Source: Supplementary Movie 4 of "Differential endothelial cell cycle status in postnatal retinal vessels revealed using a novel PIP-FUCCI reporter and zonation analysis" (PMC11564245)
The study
The authors test a fluorescent cell cycle reporter, PIP-FUCCI, in cultured primary human umbilical vein endothelial cells (HUVEC) and in blood vessels of the postnatal mouse retina.

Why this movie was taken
It is one of three movies, one each for G1, S and G2, used to follow the migration of labelled HUVEC in culture; this one is for G2. Cells were infected with PIP-FUCCI lentivirus. The reporter has two nuclear parts: mVenus-Cdt1(1-17), green, and mCherry-Geminin(1-110), red. Green alone is read as G1/G0, red alone as S, and both together (yellow/orange) as G2. The caption says a green line is the migration trace of the tracked cell. No treatment is stated. Inverted microscope, 20x objective, 37 °C and 5% CO2, one frame every 10 min; the printed clock runs from 0 to 150 min. Single panel. Scale bar 20 µm.

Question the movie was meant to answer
How does an endothelial cell move during G2, how fast and how far, for comparison with cells in other phases?

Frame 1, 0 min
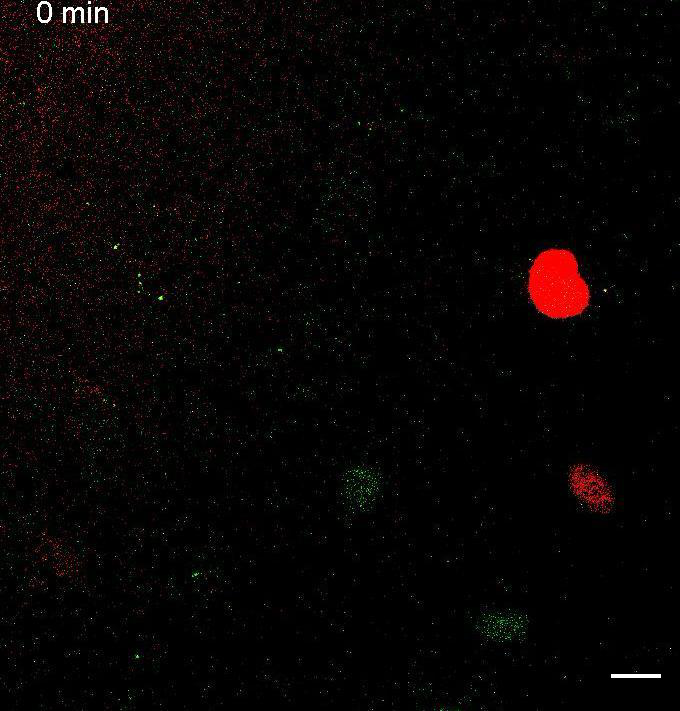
These are human umbilical vein endothelial cells in culture, with only their nuclei reporting: cell bodies, junctions and protrusions are unlabelled, so movement must be read from nuclear displacement. From other work, the ubiquitin ligase CRL4-Cdt2 destroys Cdt1(1-17) when it meets PCNA on replicating DNA, so mVenus disappears in S phase and returns once replication ends. APC/C-Cdh1 keeps mCherry-Geminin low in G1, and Geminin accumulates from S phase until mitosis. G2 nuclei therefore hold both. The experiment asks how fast and how far such a cell travels, normally by actomyosin-driven crawling that carries the nucleus along.

The culture is unsynchronised. Two faint mVenus-only bodies are consistent with G1/G0, though the rounder one, about 20 by 16 µm, could instead be a cell leaving mitosis that has just destroyed its Geminin. A dimmer mCherry nucleus near the brightest one reads as S. The brightest nucleus, roughly 29 by 23 µm and indented on one side, has accumulated abundant Geminin and is the likely cell to be tracked, though no trace is drawn yet. It shows no clear mVenus, so by the reporter's rule it is in S, probably late, rather than demonstrably G2; its saturated mCherry could also mask weak mVenus. Its single smooth outline indicates an intact interphase nucleus, not mitosis. The notch might reflect cytoskeletal pressure, but one frame cannot show direction or speed.

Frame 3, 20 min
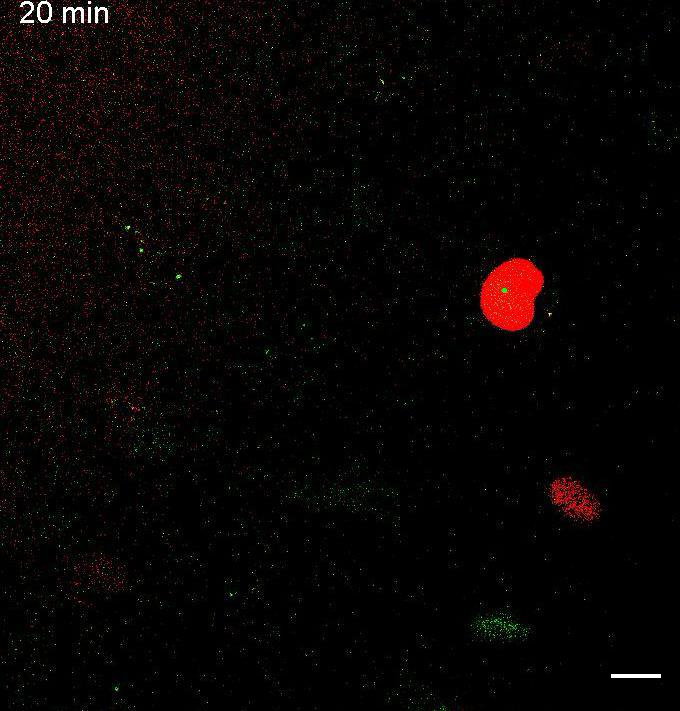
The Geminin-rich endothelial cell is crawling. Its nucleus travels about 10 µm in the first 10 min and 8 to 9 µm in the next, roughly 1 µm/min on a nearly straight path. Stage drift cannot explain this: the lower mVenus nucleus barely shifts, the neighbouring mCherry nucleus moves about 8 µm, and a faint mCherry nucleus across the field moves the opposite way.

The nucleus stays intact and its notch faces the rear throughout, while its long axis rotates by about 40°, so it turns in transit. Probably actomyosin and microtubule forces carry it; the notch might hold the centrosome and Golgi, which are unlabelled. The round spot now on the nucleus is most likely the tracking marker, not mVenus. The sparse mVenus pixels scattered in the nucleus hint at G2 without proving it.

The round mVenus-only body loses its compact outline: its reporter is spread and faint by 10 min, then forms a streak about 45 µm long by 20 min. Degradation at S entry would dim a nucleus without drawing it out. More probably this cell is leaving mitosis, with no nucleus yet re-formed and mVenus spread through a cytoplasm that is elongating; the study's whole-cycle movie shows the same brief diffuse mVenus just after a division. A change of focus remains possible.

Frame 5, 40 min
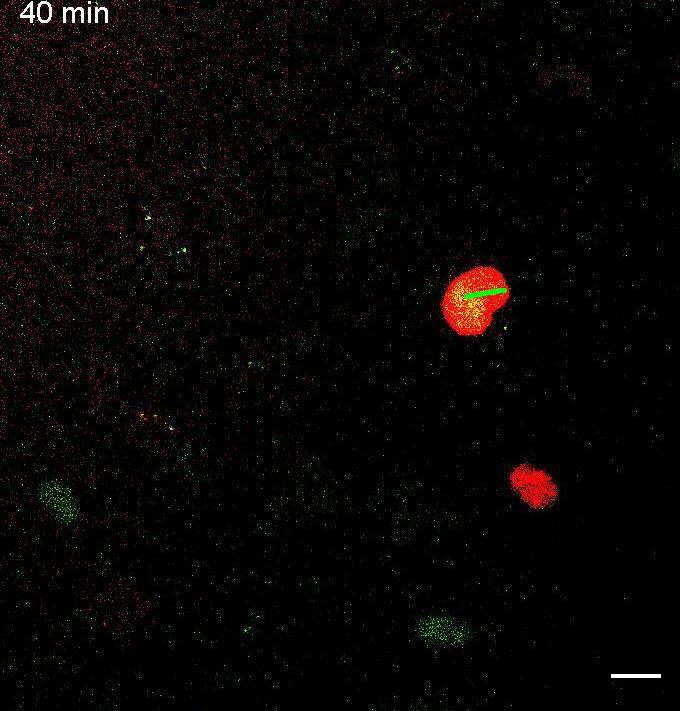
The tracked endothelial cell now shows clear evidence of entering G2: mVenus-Cdt1 pixels, sparse at 20 min, thicken through the Geminin-rich nucleus at 30 and again at 40 min. This suggests that replication is finishing, so CRL4-Cdt2 no longer destroys newly made Cdt1(1-17). The neighbouring Geminin nucleus brightens but gains no mVenus, which argues against simple bleed-through. Its brightening could be Geminin accumulation or better focus.

The tracked cell keeps crawling the same way, but unevenly: its nucleus covers about 5 µm, then 10 µm, so the pace is not visibly altered by the phase change. The notch stays on the trailing side, consistent with a persistent front-rear axis.

The faint mVenus streak seen at 20 min has parted into two weak patches about 36 µm apart, with the signal between them falling. These are probably two daughters moving apart as they respread, their reporter still diffuse.

The lower mVenus nucleus, nearly still earlier, now moves about 23 µm, and the mCherry neighbour about 17 µm, both in the tracked cell's direction. Across the field, a nucleus moves oppositely, so uniform drift cannot explain this. Neighbours are perhaps streaming together, though junctions are unlabelled.

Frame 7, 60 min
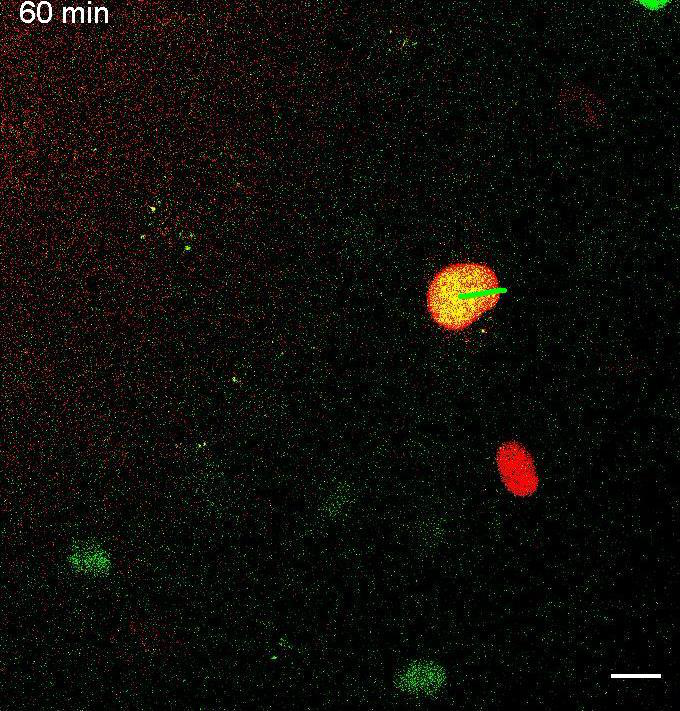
The tracked endothelial cell is now convincingly in G2: mVenus-Cdt1 builds modestly by 50 min and fills most of the Geminin-rich nucleus by 60 min. Some of the last jump is probably imaging, because background and other mVenus nuclei brighten too, but the Geminin neighbour still shows no clear mVenus and remains S-like.

The tracked cell has also slowed. Its nucleus advances only about 5 to 6 µm in 20 min, under 0.3 µm/min against 0.5 to 1 earlier. Its notch grows shallower, perhaps because cytoskeletal forces on the nucleus relax. The nucleus stays intact, without sign of mitosis.

G2 entry may not cause the slowing: the S-like neighbour also falls from about 8 to 2 µm per 10 min, so pausing or unseen cell contacts could explain both. The two established mVenus (G1/G0) cells instead travel 9 to 15 µm per 10 min, now largely perpendicular to the tracked path.

The two faint mVenus patches have meanwhile condensed into small, compact bodies, 32 then 40 µm apart, with nothing above background between them at 50 min. This fits sister cells rebuilding their nuclei and importing the reporter early in G1, and strengthens the reading that their parent divided at the start.

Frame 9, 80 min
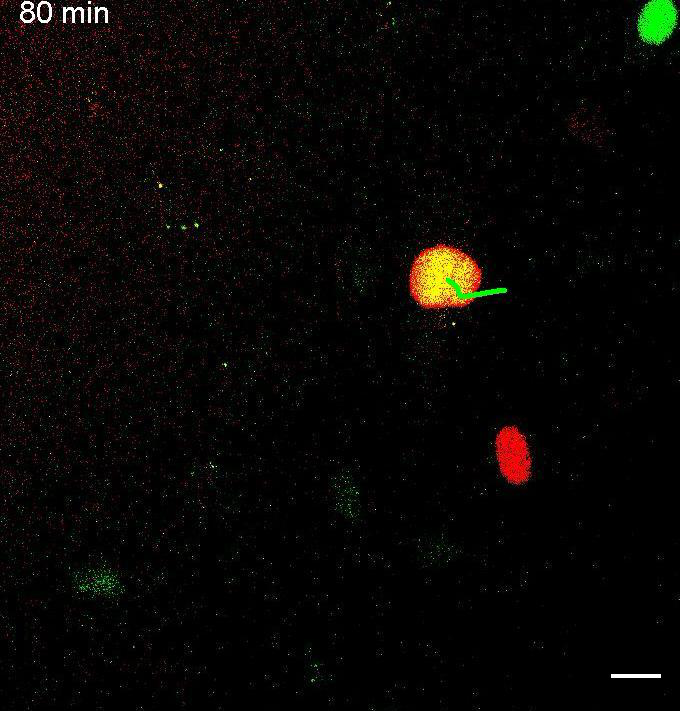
The tracked endothelial cell changes course while in G2. After the slow stretch its nucleus leaves the old path at about 50 to 60°, covering 4 to 5 µm and then about 6 µm. That is roughly 0.5 µm/min, below its early pace but faster than at 60 min. The slowdown therefore looks more like a pause before reorientation than a lasting G2 effect. The cell probably withdraws one leading edge and extends another, although neither is labelled. The nuclear indentation shifts and flattens, so the nucleus rotates or reshapes during the turn.

mVenus-Cdt1 stays high beside abundant Geminin although the background and faint mVenus nuclei dim, which strengthens the G2 reading. The S-like neighbour still lacks clear mVenus and moves only about 6 µm, partly in the same direction.

A strongly mVenus-positive G1/G0 cell enters the field at about 0.7 µm/min, moving roughly opposite to the S-like neighbour, while another leaves. G1/G0 cells are thus also motile, and shared drift cannot explain these paths.

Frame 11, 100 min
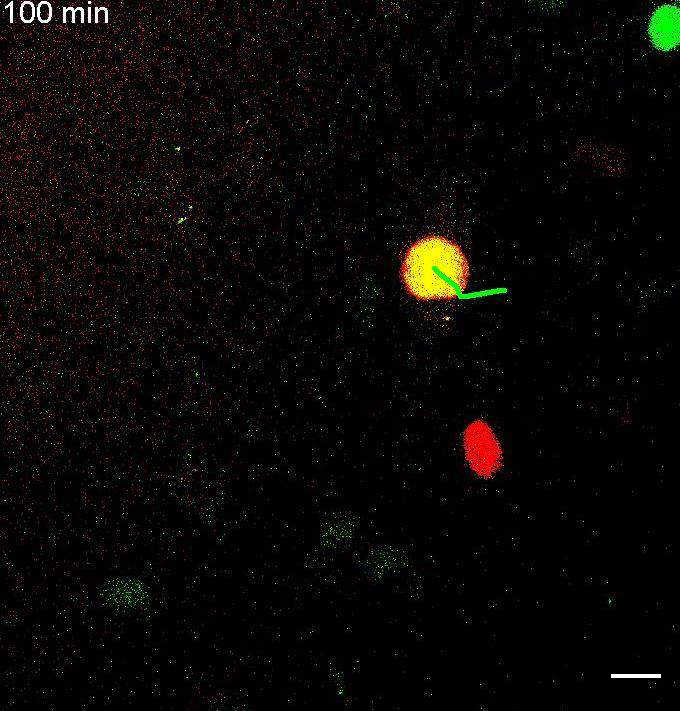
The tracked endothelial cell keeps to its new heading but slows again: its nucleus covers about 3 µm, then 2 µm, or roughly 0.25 µm/min, as slow as the earlier pause. Direction is preserved with little pace.

mVenus-Cdt1 becomes denser and more even beside Geminin, while faint mVenus nuclei do not brighten comparably. That fits continued Cdt1(1-17) accumulation after replication, deeper into G2. The nucleus also loses its broad, notched shape, changing from about 29 by 26 µm to nearly circular at 27 by 26 µm with one slightly flattened side. Reduced cytoskeletal load could round it, as could early rounding before mitosis. Its compact, smooth-edged reporter signal still indicates an intact envelope, not mitotic entry. A faint haze of both reporters extends from two opposite sides of the nucleus, oblique to its heading. It probably marks a little cytoplasmic reporter in an elongated cell body.

The S-like neighbour, still without clear mVenus, travels about 13 µm, faster than the G2 cell. The two faint mVenus sister nuclei reverse their separation and close from about 42 to 22 µm apart, one covering some 22 µm; a third mVenus cell moves the opposite way to that one. Slow movement here might accompany G2, but these few unsteady cells cannot establish a phase effect.

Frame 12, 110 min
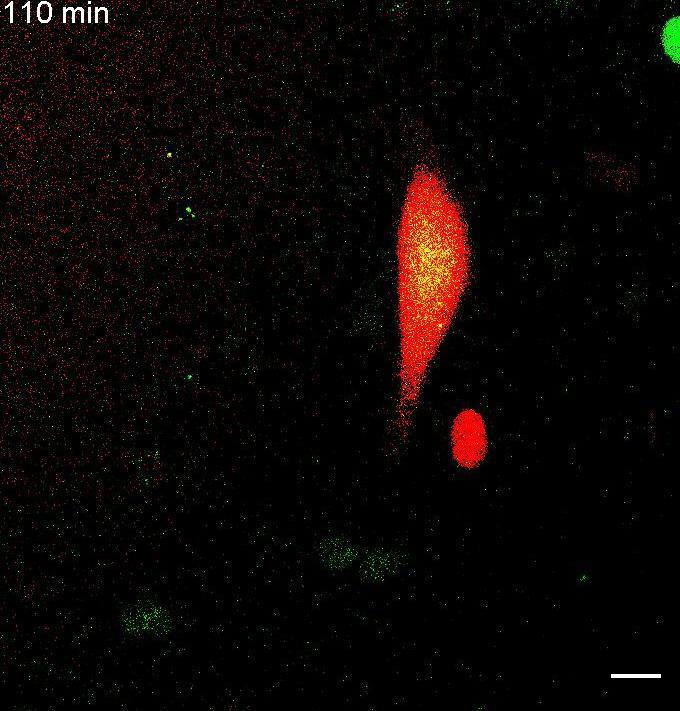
The tracked endothelial cell has most likely left G2 and entered mitosis: its nuclear envelope has broken down, releasing the reporter into the cytoplasm. Between 100 and 110 min the sharp, round nuclear edge disappears, and mCherry-Geminin fills a tapered cell over 100 µm long. A local nuclear rupture would probably leave a recognisable nucleus. Probably CDK1-cyclin B disassembled the lamina and nuclear pores.

mVenus-Cdt1 now shows only in the broad middle, where the cell is probably thickest; dilution explains this better than degradation, because the mVenus summed over the whole cell has not fallen. Geminin remains abundant, suggesting that APC/C has not yet destroyed it and anaphase lies ahead.

The cell has not rounded up. Its long axis, only faintly hinted at by haze beside the nucleus at 100 min, lies almost perpendicular to its early path and oblique to its later one, so nuclear heading did not simply follow cell shape. The 100 min nuclear rounding now looks premitotic, and the slow pace might be too. The trace is gone, so G2 tracking apparently ends here. The S-like neighbour, still without clear mVenus, moves about 7 µm, and the two faint mVenus sister nuclei come to about 18 µm apart, almost side by side.

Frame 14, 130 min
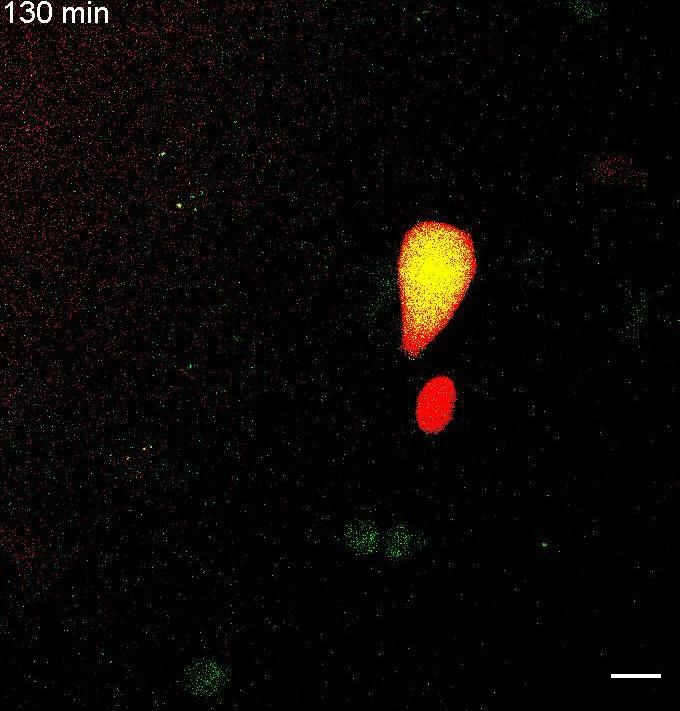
The former G2 endothelial cell is now contracting for mitosis. It draws in both ends, shortening from about 115 to 80 and then 55 µm, while its middle stays roughly in place, so this is contraction rather than travel. In other cells, disassembly of focal adhesions, RhoA-driven cortical myosin and osmotic swelling cause such rounding, and in HeLa it starts before envelope breakdown and lasts about 14 min (PMC3763371). This cell is later and slower: at least 20 min after breakdown it is still pear-shaped, nearly twice as long as wide. Its long axis also swings by roughly 10° as the ends come in, perhaps because its attachments release unevenly; thin retraction fibres could remain undetected here.

mVenus-Cdt1 intensifies across the body as the cell shortens without widening much. A thicker cell puts more reporter in the light path, supporting thickness and dilution over degradation. Abundant Geminin and no furrow fit a stage before anaphase, with APC/C not yet acting on the reporter, though chromosomes are unlabelled.

The S-like neighbour, still without clear mVenus, moves about 8 and then 11 µm toward the retracting end, perhaps into vacated substrate. One mVenus (G1/G0) cell covers roughly 34 µm, so motility continues around the dividing cell.

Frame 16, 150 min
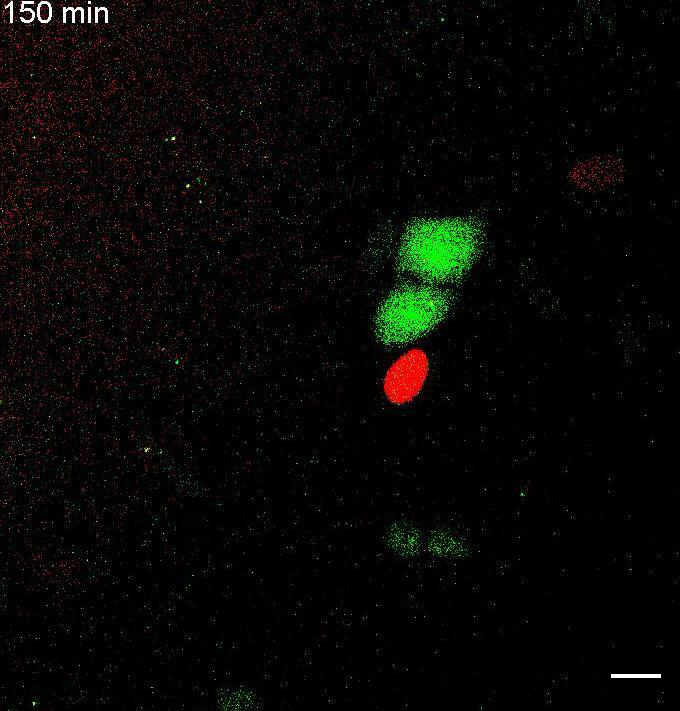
The contracted endothelial cell has divided, and its daughters now carry the reporter's G1 signature. At 140 min it was still one unfurrowed body, about 49 by 30 µm, full of Geminin and not fully round. Ten minutes later two mVenus-Cdt1 bodies, centres about 28 µm apart, lie within 5° of that body's long axis, which had turned roughly 20° since 110 min. A narrow dim cleft between them fits furrow ingression, though abscission cannot be judged.

mCherry-Geminin has almost vanished from both daughters, while the neighbour keeps its own, so bleaching or channel loss is unlikely. APC/C has probably marked it for proteasomal destruction at anaphase; display saturation could hide an earlier start. mVenus survives because CRL4-Cdt2 needs replication-bound PCNA. Its soft-edged spread suggests that it still fills the cytoplasm, so G1 nuclei may not have re-formed.

This confirms the mitotic reading at 110 min and places division 30 to 50 min after envelope breakdown. The S-like neighbour moves about 10, then 6 µm, ending beside the nearer daughter. Scattered mVenus pixels in it, about as many as the tracked nucleus held at 20 min, hint at G2, although glow from the adjacent daughter could contribute.

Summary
The reporter reads two ubiquitin ligases. From other work, CRL4-Cdt2 destroys mVenus-Cdt1(1-17) during replication, while APC/C removes mCherry-Geminin from anaphase through G1. These HUVEC cycle asynchronously, and nuclear movement stands in for cell migration.

The tracked endothelial cell began Geminin-rich without clear mVenus, probably in late S, crawling at about 1 µm/min. mVenus was sparse at 20 min, thickened from 30 min and filled most of the nucleus by 60 min, marking G2. The cell slowed around 50-60 min, turned by 80 min, then crept along its new course as its nucleus rounded by 100 min. By 110 min its nuclear envelope had most likely broken down, spilling reporter through a body over 100 µm long. It retracted to about 49 by 30 µm by 140 min. By 150 min it had divided into two mVenus-positive daughters nearly free of Geminin, as expected after APC/C activation.

A second, dimmer cell was probably finishing division at the start: its mVenus spread out by 10-20 min, parted into two patches by 30-40 min and condensed into two nuclei by 50-60 min. The S-like neighbour gained Geminin and nuclear size, consistent with progress through S, and kept moving, as did the G1/G0 cells.

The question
The movie answers partly. From 40 to 100 min, when G2 is best supported, the nucleus travelled roughly 20 µm, or about 0.34 µm/min. Starting at 20 min, where the trace begins, gives about 36 µm, or 0.45 µm/min. Its movement was uneven: a straight run (20-40 min), a near-pause (60 min), a turn (80 min) and slow progress (100 min). Later displacement reflects mitosis, not crawling.

The S-like neighbour averaged about 0.5 µm/min over 40-100 min. In the companion movies the tracked cells averaged roughly 0.5 µm/min in G1 (12 h) and 0.4 µm/min in S (6 h), so this G2 cell lies close to both and no G2-specific speed is established. One cell per phase, unequal durations, 10-min sampling, an uncertain G2 start and uncorrected drift limit the comparison.

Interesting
1. The interval from first mVenus to envelope breakdown was only about 80-90 min, against roughly 140 min from the mVenus rise to mitosis in the study's whole-cycle movie. G2 might be brief here, or saturated Geminin might mask the first mVenus. Confidence in the interval is moderate, in a short G2 low. Imaging a PCNA reporter with unsaturated exposures would separate these.

2. The cell lost its envelope while elongated, contracted for over 30 min without becoming round, and divided within 5° of its 140 min axis but about 20° off its 110 min axis. HUVEC in 2D culture normally become spherical by metaphase (PMC7619237), so this cell is unusual. In HeLa and 3T3 cells the prometaphase axis predicts division better than the interphase axis (PMC12193269); the same could hold here. The sequence is secure, the mechanism a guess. Labelled chromatin, tubulin and membrane, with cells on adhesive lines or without LGN, would test it.

3. The probable sister cells drew apart to about 42 µm by 80 min, then returned to lie some 18 µm apart by 110 min and moved on together. Retained junctions or a lingering midbody bridge might pull them back. Their signal is faint, so the division is likely rather than certain, and the cause is unknown. VE-cadherin and midbody labels across many divisions, with and without junction blockade, would test it.

